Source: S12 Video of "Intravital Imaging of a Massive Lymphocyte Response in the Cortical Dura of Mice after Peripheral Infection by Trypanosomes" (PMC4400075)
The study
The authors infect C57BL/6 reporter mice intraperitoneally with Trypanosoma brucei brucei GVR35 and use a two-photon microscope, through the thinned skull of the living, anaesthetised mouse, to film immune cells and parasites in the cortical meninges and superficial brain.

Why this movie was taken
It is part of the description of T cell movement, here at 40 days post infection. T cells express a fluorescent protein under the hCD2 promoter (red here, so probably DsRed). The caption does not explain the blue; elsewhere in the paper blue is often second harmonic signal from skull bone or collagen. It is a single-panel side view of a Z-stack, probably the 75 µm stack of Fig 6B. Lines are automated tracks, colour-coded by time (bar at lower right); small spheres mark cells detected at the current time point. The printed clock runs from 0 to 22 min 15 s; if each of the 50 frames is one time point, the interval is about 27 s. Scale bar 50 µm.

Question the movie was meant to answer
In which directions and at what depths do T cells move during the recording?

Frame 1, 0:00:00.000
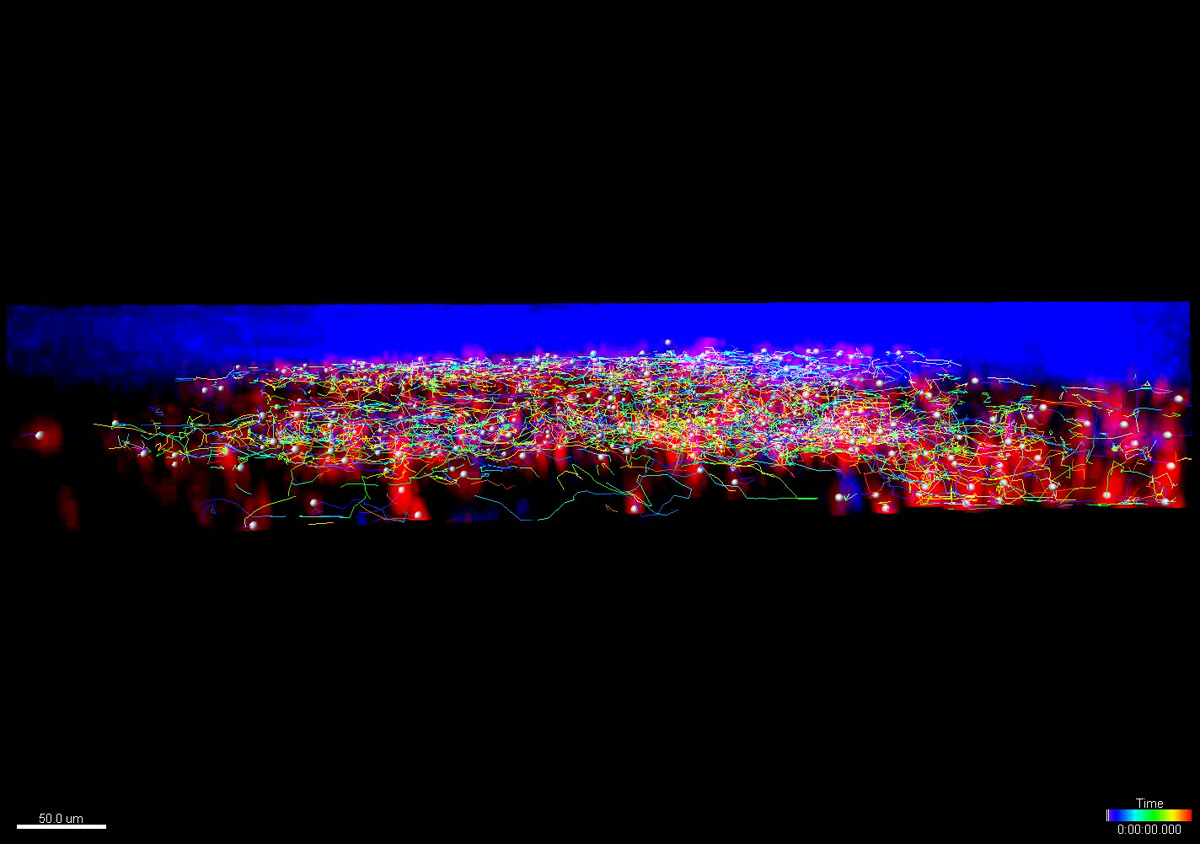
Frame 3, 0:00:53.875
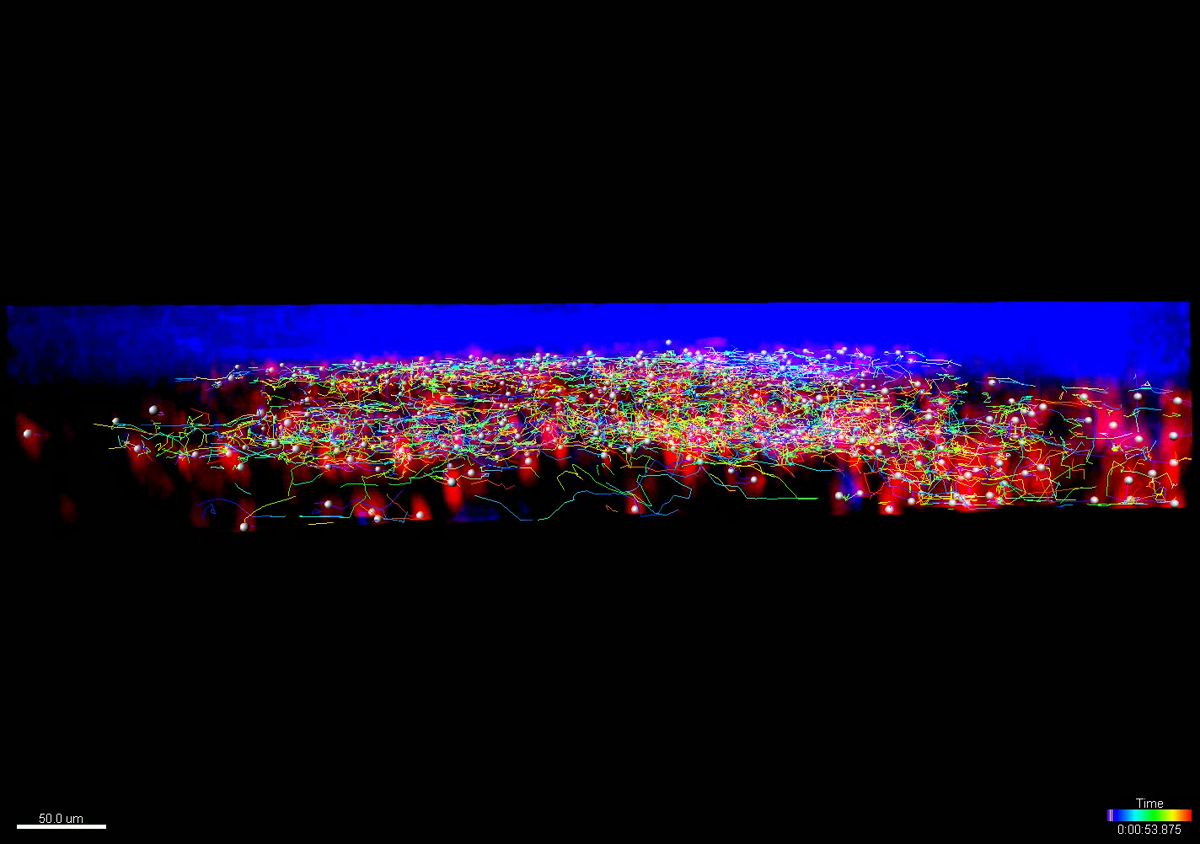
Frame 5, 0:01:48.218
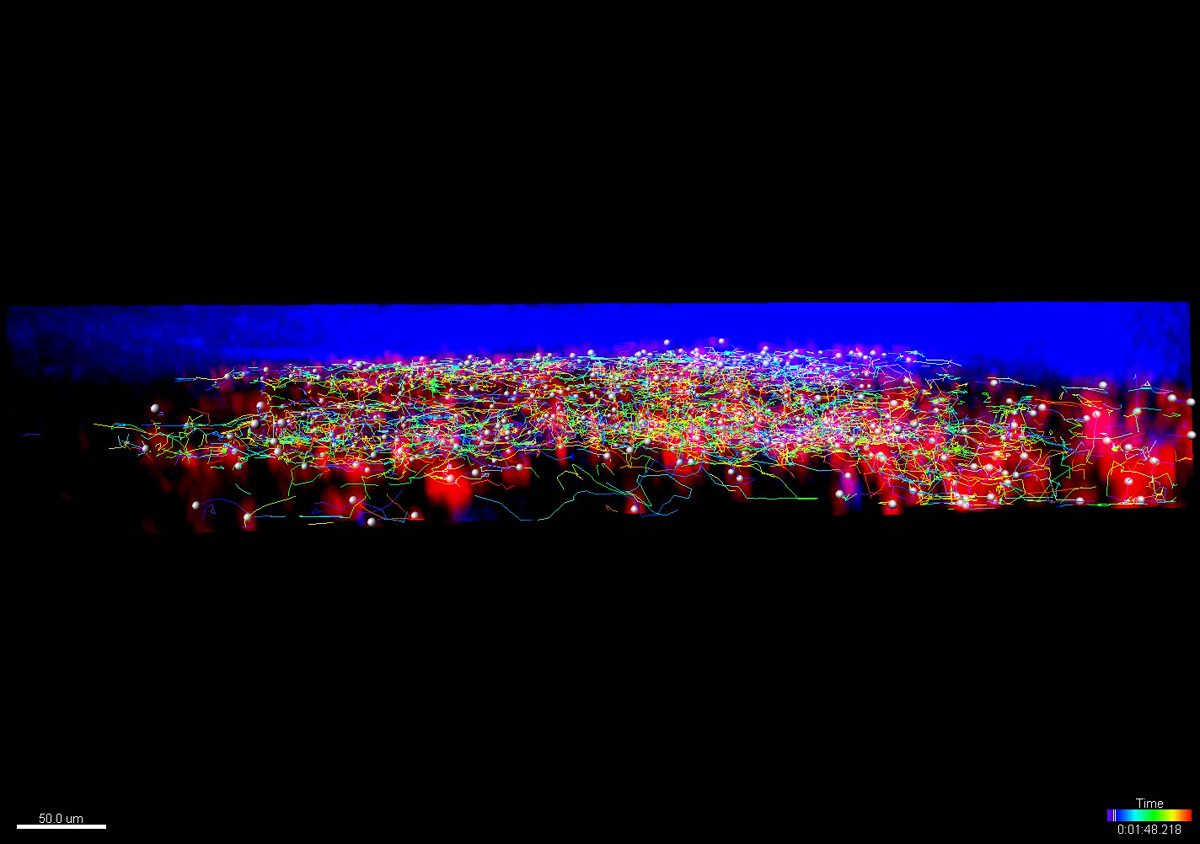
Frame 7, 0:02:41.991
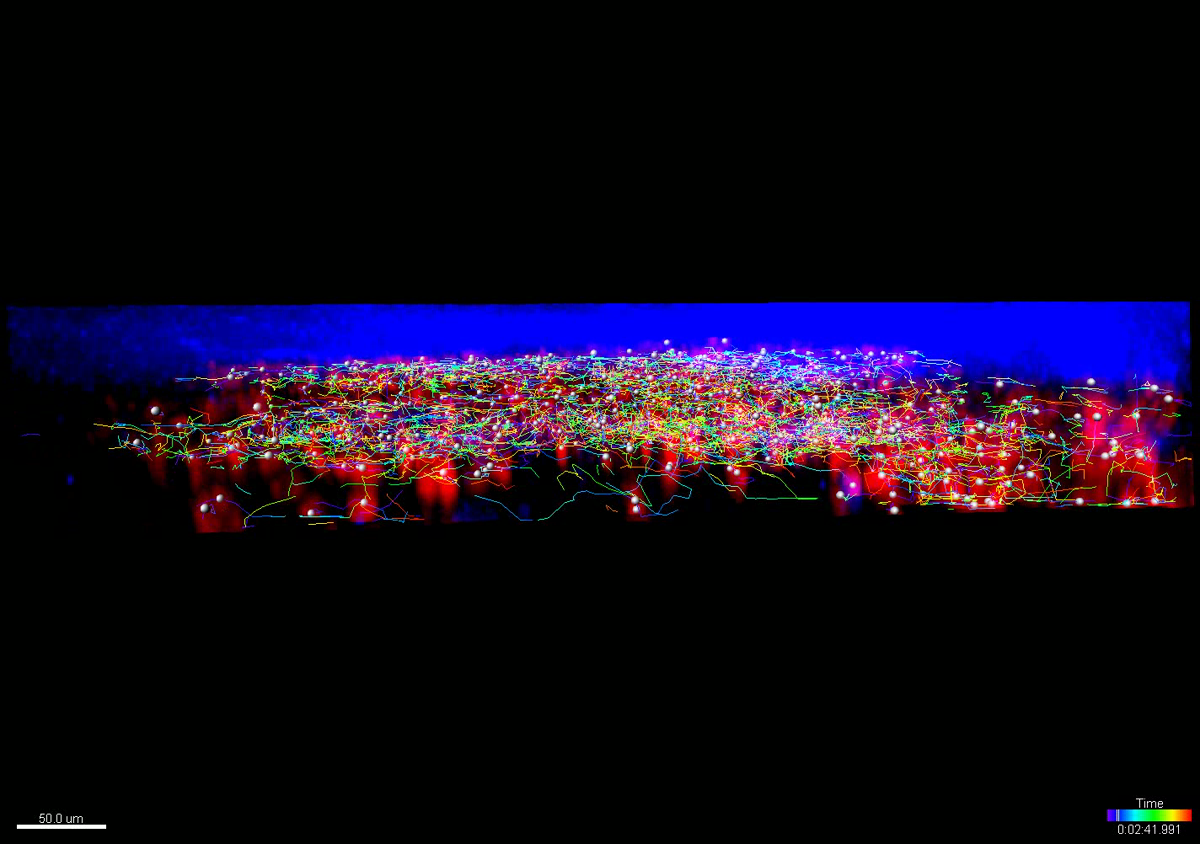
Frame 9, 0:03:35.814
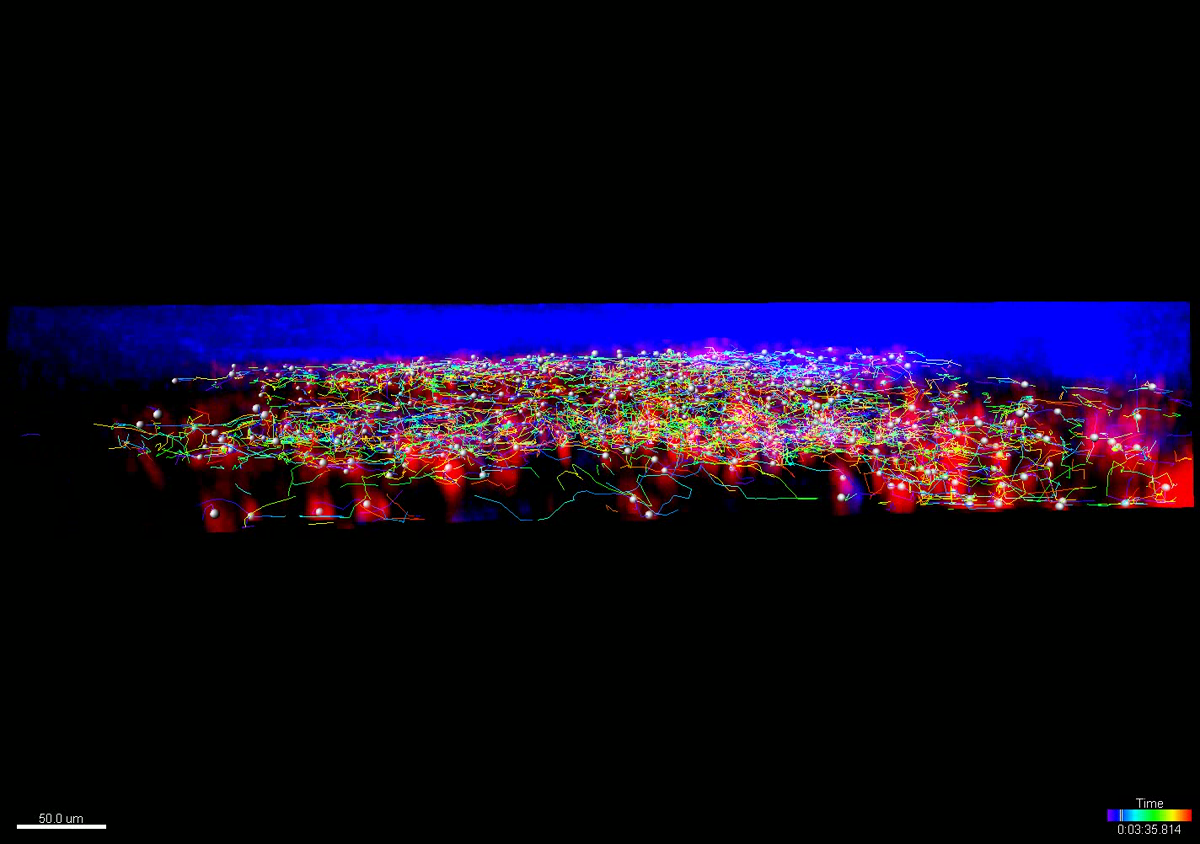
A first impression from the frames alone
A second-harmonic-rich strand may provide a vertical route for T cells between meningeal levels. Seen: at the outer lateral edge, second-harmonic signal reaches well below the bone and mixes with reporter. Floor-reaching infiltrate and several steep drawn paths occur in the same neighbourhood. Mid-field, T cells form a thick band with few steep paths below it. Established: bridging veins cross the arachnoid, and their cuffs have been described in other work as gaps in the arachnoid barrier. Inference: a collagen-sheathed vessel or cuff could let T cells cross levels here, explaining why depth exchange is freest on this side. The side projection cannot show whether the cells actually touch this structure, and axial blur could stretch a shallow collagen sheet downward.

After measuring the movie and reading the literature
No vertical strand guiding T cells is evident
In this one side view, the blue signal that looked like a strand hanging from the skull is mainly faint separate patches at mid-depth, and T cells at that depth were not detectably steeper in their movement there (28 of 73 moving steps) than elsewhere (405 of 1,182).

The question was whether collagen-like signal at one side of this view forms a strand from bone down through the T cell layer, and whether T cells use it to change depth. The direct tests (3D distances in the raw volume, vessel dye, arachnoid marker) cannot be run on this projection; what follows are substitutes in one movie.

The ingredients are there. Blue lies below the bone at the right edge in 10 of 10 frames printed, and T cell signal reaches the stack floor beside it. The shape is not a strand. In 5 of 7 columns blue dims at y 403-414, then rises at about y 430-440; in 2 of 7 there is no clear dip, so contact with bone is not excluded. Beneath the patches, at y 475-505, where the infiltrate reaches the floor, blue is about 2 of 255. Weaker blue lies at the same depth mid-field, partly contaminated by track lines, and a separate blob lies deeper at x about 850.

Movement was tested by linking detected-cell spheres between frames (5,865 steps). At the depth of the blue, 28 of 73 moving steps at the right patches were steep, against 405 of 1,182 elsewhere, p=0.53. This sample could miss a modest excess. Visible steep tracks are real: two early cells go down 41 and 34 px almost vertically.

Several measurements go the other way. Just below the blue, 17 of 31 steps are steep against 96 of 318, p=0.008 uncorrected, and p=0.07 against the adjacent strip. Steep linked chains are 0.17 of 30 against 0.03-0.10 elsewhere. Drawn lines are steeper within 50 px of the patches, though also in a strip mostly without blue. Steps are not independent and several depths were compared. These favour, at most, extra vertical freedom in the deep right-hand infiltrate; whether the blue has any part is untested.

The paper already reports occasional vertical movements both ways, no net descent and no vessel preference; Fig 6D shows deep tracks at left and middle too. Nothing read or viewed describes a strand. Cuffs around bridging veins are a later idea, known here through a review; nothing in this clip marks a vein or the arachnoid. None of the 4 other movies opened could test it.

Best reading, inferred: patchy mid-depth collagen or other blue-channel signal, contrast-enhanced and seen edge-on, beside a locally deep infiltrate. The proposed route is not supported, but a hidden vessel is not ruled out.

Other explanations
1. Collagen-sheathed bridging vein or arachnoid cuff guiding T cells (first reader), about 6%. For: static blue, floor-deep T cells, two early near-vertical downward chains (41 and 34 px within 2 and 6 px of x), raised steepness at y 460-495, steeper lines within 50 px. Against: dip in 5 of 7 columns, almost no blue beneath the patches below y 475, no detectable step excess at the blue's depth. No vessel dye, so not tested directly.
2. A real local deepening of the infiltrate at the right (perivascular or other pocket), unrelated to the blue, in which deep cells move more vertically, about 18%. For: red reaches the floor from x about 900 on, mostly without blue; lines are steeper from x 1010; 17/31 at y 460-495. Against: p=0.07 against the adjacent strip; dependent steps.
3. Track or projection artefact as the main cause of steep runs (jumps between axially stacked cells, clipping at the floor), about 11%. For: 67 isolated red blobs have median height/width 1.28; flat tracks pile up at y about 500-505. Against: spheres on the two longest right-edge chains move stepwise over several frames.
4. Drift carrying bone SHG downward: bone edge at x 1150 moved from y 386 to 398, and the paper reports Z drift. It may explain late filling of the gap, not patches already present at frame 1.

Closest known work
Nearest opened: PMC4400075 (passages read), same clip; it reports vertical excursions in both directions. What is left as new is only an untested local excess of steep steps below the blue (17/31). PMC5595162 (passages read), protocol with the same preparation: collagen SHG marks dura; says some observations suggest T cells can cross the arachnoid, mechanism unknown; no strand-guided movement in the passages read. PMC12998060 (passages read), review: reports that Smyth et al. proposed arachnoid cuff exit points along bridging veins, the idea behind the first reader's inference; Smyth et al. itself was not found by search and not read. PMC10511632 (passages read): SHG shows collagen-rich dura, subpial space and trabeculae bridging the subarachnoid space in spinal cord; few T cells on arachnoid cells or trabeculae, more on pia; different disease and site. PMC10723712 (passages read): meninges in chronic T. brucei infection by transcriptomics; no live tracking in the passages read. PMC4458278 (listing only): collagen trabeculae between arachnoid and pia.

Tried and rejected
First sphere detector found only 5-12 cells per sampled frame and was discarded; the second found 170-205 with a good overlay. First crop missed the slab. Blue as T cell bleed-through rejected for the right patches (r = -0.05 with red); for the blob at x 850, r = 0.43, so not rejected there. Steepness around that blob: steps 0.28, 0.40, 0.31 outward, no gradient. No physical sizes given: the scale bar (88 px for 50 um) makes the field about 670 um wide, whereas Fig 6B's bar implies about 350 um, so the bar may not hold in this view (inference).

